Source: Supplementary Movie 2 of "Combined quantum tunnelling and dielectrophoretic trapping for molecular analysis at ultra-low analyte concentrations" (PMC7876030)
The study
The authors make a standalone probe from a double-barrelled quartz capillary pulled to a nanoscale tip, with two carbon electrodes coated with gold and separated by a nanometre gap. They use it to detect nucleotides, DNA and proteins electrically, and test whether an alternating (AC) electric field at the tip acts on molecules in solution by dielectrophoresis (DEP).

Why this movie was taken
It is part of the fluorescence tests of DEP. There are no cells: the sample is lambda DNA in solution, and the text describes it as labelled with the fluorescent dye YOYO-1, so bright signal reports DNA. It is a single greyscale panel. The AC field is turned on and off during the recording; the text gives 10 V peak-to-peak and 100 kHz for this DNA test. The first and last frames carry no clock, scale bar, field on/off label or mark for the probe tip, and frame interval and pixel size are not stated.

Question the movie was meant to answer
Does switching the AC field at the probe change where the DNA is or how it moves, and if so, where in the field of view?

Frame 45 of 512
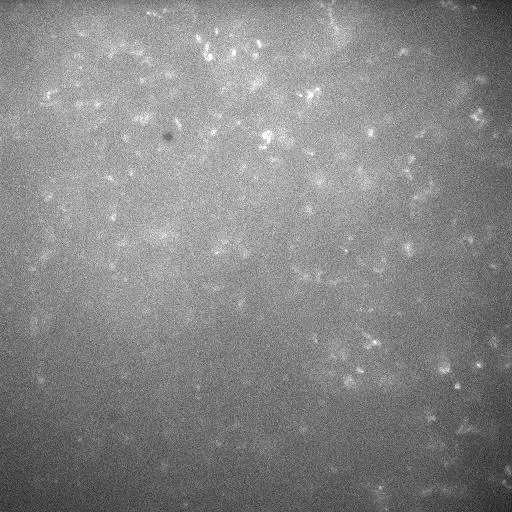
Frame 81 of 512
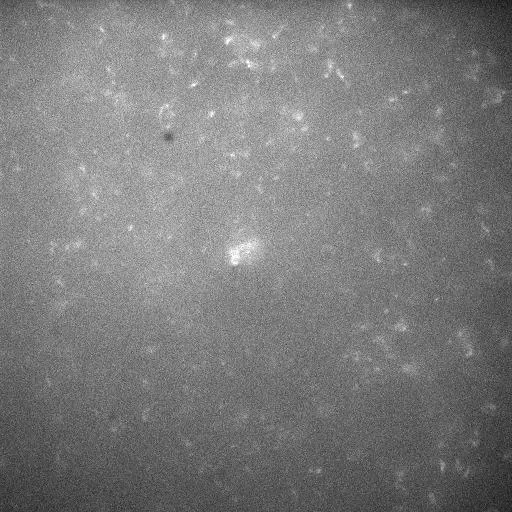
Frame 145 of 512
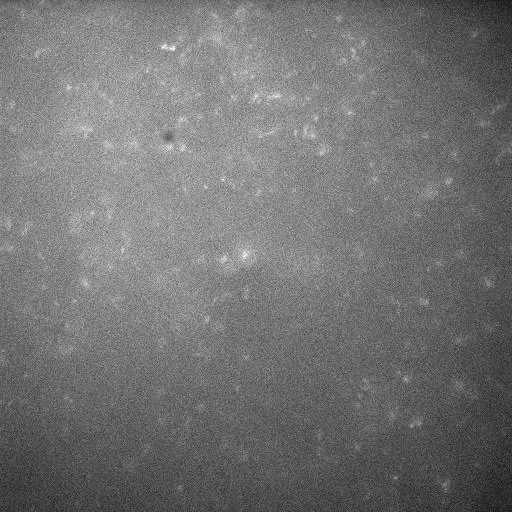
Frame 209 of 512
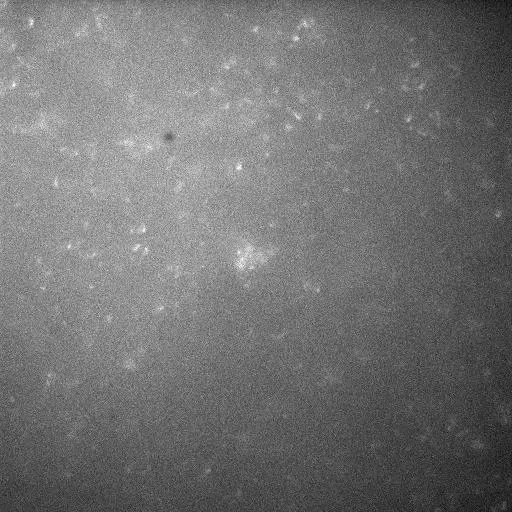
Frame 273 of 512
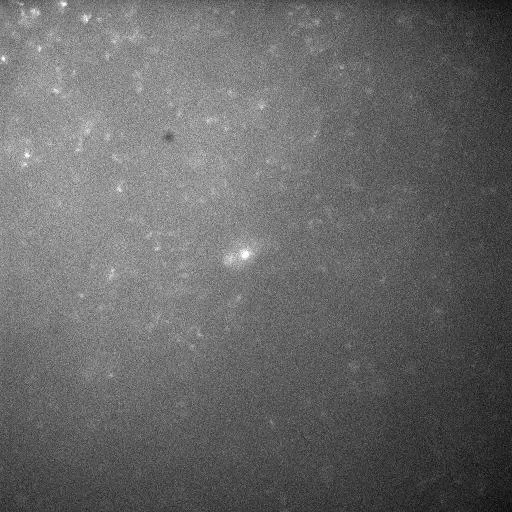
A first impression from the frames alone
Field-gated DNA motion is a one-way stream through the site, not attraction from all sides. In each of three episodes (about 45-64, 133-168, 232-340) the notes record DNA converging on one side and leaving on the other, about five times faster near the site than at the field edges, with abrupt starts and stops. Known: simple positive DEP draws molecules up the gradient from all around and falls off steeply with distance. Inference: the tip also pumps liquid (AC electroosmosis or electrothermal flow), probably with a direction set by asymmetry of the two electrodes or by probe tilt. Flow may then supply much of the DNA that DEP holds. The background mentions only DEP.

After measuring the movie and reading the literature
Probe drives DNA past its tip one way
In all three episodes when the field appears to be on, DNA streams across the probe tip from left to right, towards it on one side and away from it on the other, which looks more like a one-way pump than a magnet pulling from all sides.

What is missing comes first. There is no field log, no neutral tracer and no second probe, so the cause of the motion and its direction are not tested here. What can be counted is how the DNA moves.

The movie was made to show lambda-DNA gathering at a probe tip by dielectrophoresis, which pulls polarisable molecules toward the strongest field from every side. In three of three episodes (frames 44-64, 134-169, 232-339) DNA instead starts to stream across the tip within a few images and stops as sharply. Every picture is shown twice, so the movie has 256 time points. Following single DNA spots, 26 of 26 on the left approach the tip and 0 of 22 on the right do. With background drift removed, windows on every side still move right in the ON segments, at a median of 2.2-5.3 px per image, against 0.65 or less in off intervals. Speed falls about fivefold from 20-60 to 150-230 px. The method recovers an artificial inflow as inflow, so convergence would have been seen. A point-force flow removes 35-40% of the residual; radial and dipole fields at most 4%.

Some results go against a tidy story. In one off interval the whole field drifts right, so track direction alone would mislead; only the speed peak at the tip separates stream from drift. The point-force fit leaves most of the residual, and its centre is about 30 px off in one segment. Capture is less regular than streaming: the tip gains DNA clearly in episode 1 but shows a net loss over episode 2.

The best reading is that the energised tip pumps liquid while dielectrophoresis holds some of what comes close. In DI water I favour AC electroosmosis over electrothermal flow, without proof. The observation is confirmed; the interpretation is partly supported, since mechanism, asymmetry and the share of DNA delivered are unmeasured.

The paper does not report the stream. Its text says DNA localises around the tip; Figs 1a and 6a draw arrows from both sides, and for DNA the right-hand arrow in Fig. 6a is contradicted. Supplementary Fig. 22 gives stills only, with a 20 Vpp label against a 10 V caption.

The general idea is known: the same group wrote in 2016 that electrothermal flow delivers DNA into a nanopipette trap (PMC4729827), and nanogap electroosmosis near 100 kHz is described on chips (PMC12412179). What is left as new is a gated one-way stream at one free-standing two-electrode probe. Neutral tracers, a field log and swapping the driven electrode would settle it.

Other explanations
1. Positive DEP alone as cause of the far motion: against, 0 of 22 right-hand tracks approach and there is no net radial component, though an inflow control is detected. About 2%. It remains the likely cause of retention within about 20-30 px, which the tracking does not resolve.
2. Electrothermal flow: for, the same group invokes it at gold-coated nanopipettes; against, low conductivity. About 25%, as one version of the flow reading.
3. DC offset or rectified current moving DNA by electrophoresis: one pole gives radial motion (absent); two close poles a fast-falling dipole (fit gain 4% or less). About 4%. DC-driven electroosmosis along the glass would itself be a flow and stays open.
4. Background drift, stage or probe movement: drift is real and gives the same track signs in frames 172-228, but subtracting it leaves the stream in 4 of 4 ON segments and none in 3 off intervals. About 3%.
5. Vibration-driven streaming or gas at the tip: not excluded; no bubble or shaking visible. About 4%.
6. Display artefact: doubled frames and dimming (mean 148 to about 86) cannot create directed, position-dependent displacement. Under 1%.

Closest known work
PMC4729827 (opened; Freedman et al. 2016): the nearest. Gold-coated nanopipette, DNA, AC trapping; says electrothermal flow acts besides DEP and 'plays a role in enhancing the capture efficiency by delivering DNA into the trapping volume', with bead tracks and steep voltage dependence. Same: flow-assisted delivery to a nanopipette trap. Differs: tip above a planar counter electrode tens of micrometres away, about 1 MHz, flow attributed to heating and electroosmosis discounted; no one-way stream in the text read (its figures and supplement were not viewed).
PMC12412179 (opened, passages; Blankenburg et al. 2025): AC electroosmosis at planar nanogap nanoelectrodes, stable near 100 kHz for 960 nm width, conveyor-like bead motion with DEP superposed. Differs: chip, beads, rolls along electrodes.
PMC5928082 (search result only): DC nanopipette trap combining dielectrophoretic, electrophoretic and electroosmotic forces.
PMC11935900 (search result only): net electroosmotic pumping with asymmetric electrodes.
LEFT AS NEW: a gated one-way stream at a free-standing two-electrode probe, seen with one probe.

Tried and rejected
Site first set at (243,285); brightness and activity rings from that centre were discarded once kymographs placed the mass at y about 253. Radial and dipole models fitted no better than uniform drift. Frames 484-504 were checked as a fourth episode and rejected as bulk drift. Track direction alone was rejected as a test because drift in 172-228 gives the same signs. My earlier wording that the site gains DNA in every episode, and that the cloud loses half its signal at once on restart, is withdrawn: episode 2 is a net loss, and the first-image loss within 22 px is 28% and 42%. Frame-mean brightness steps at 134 and 232 were not used as a field marker, since display scaling is unknown. No absolute speeds: no frame rate. The literature search covers openly licensed PMC papers only.

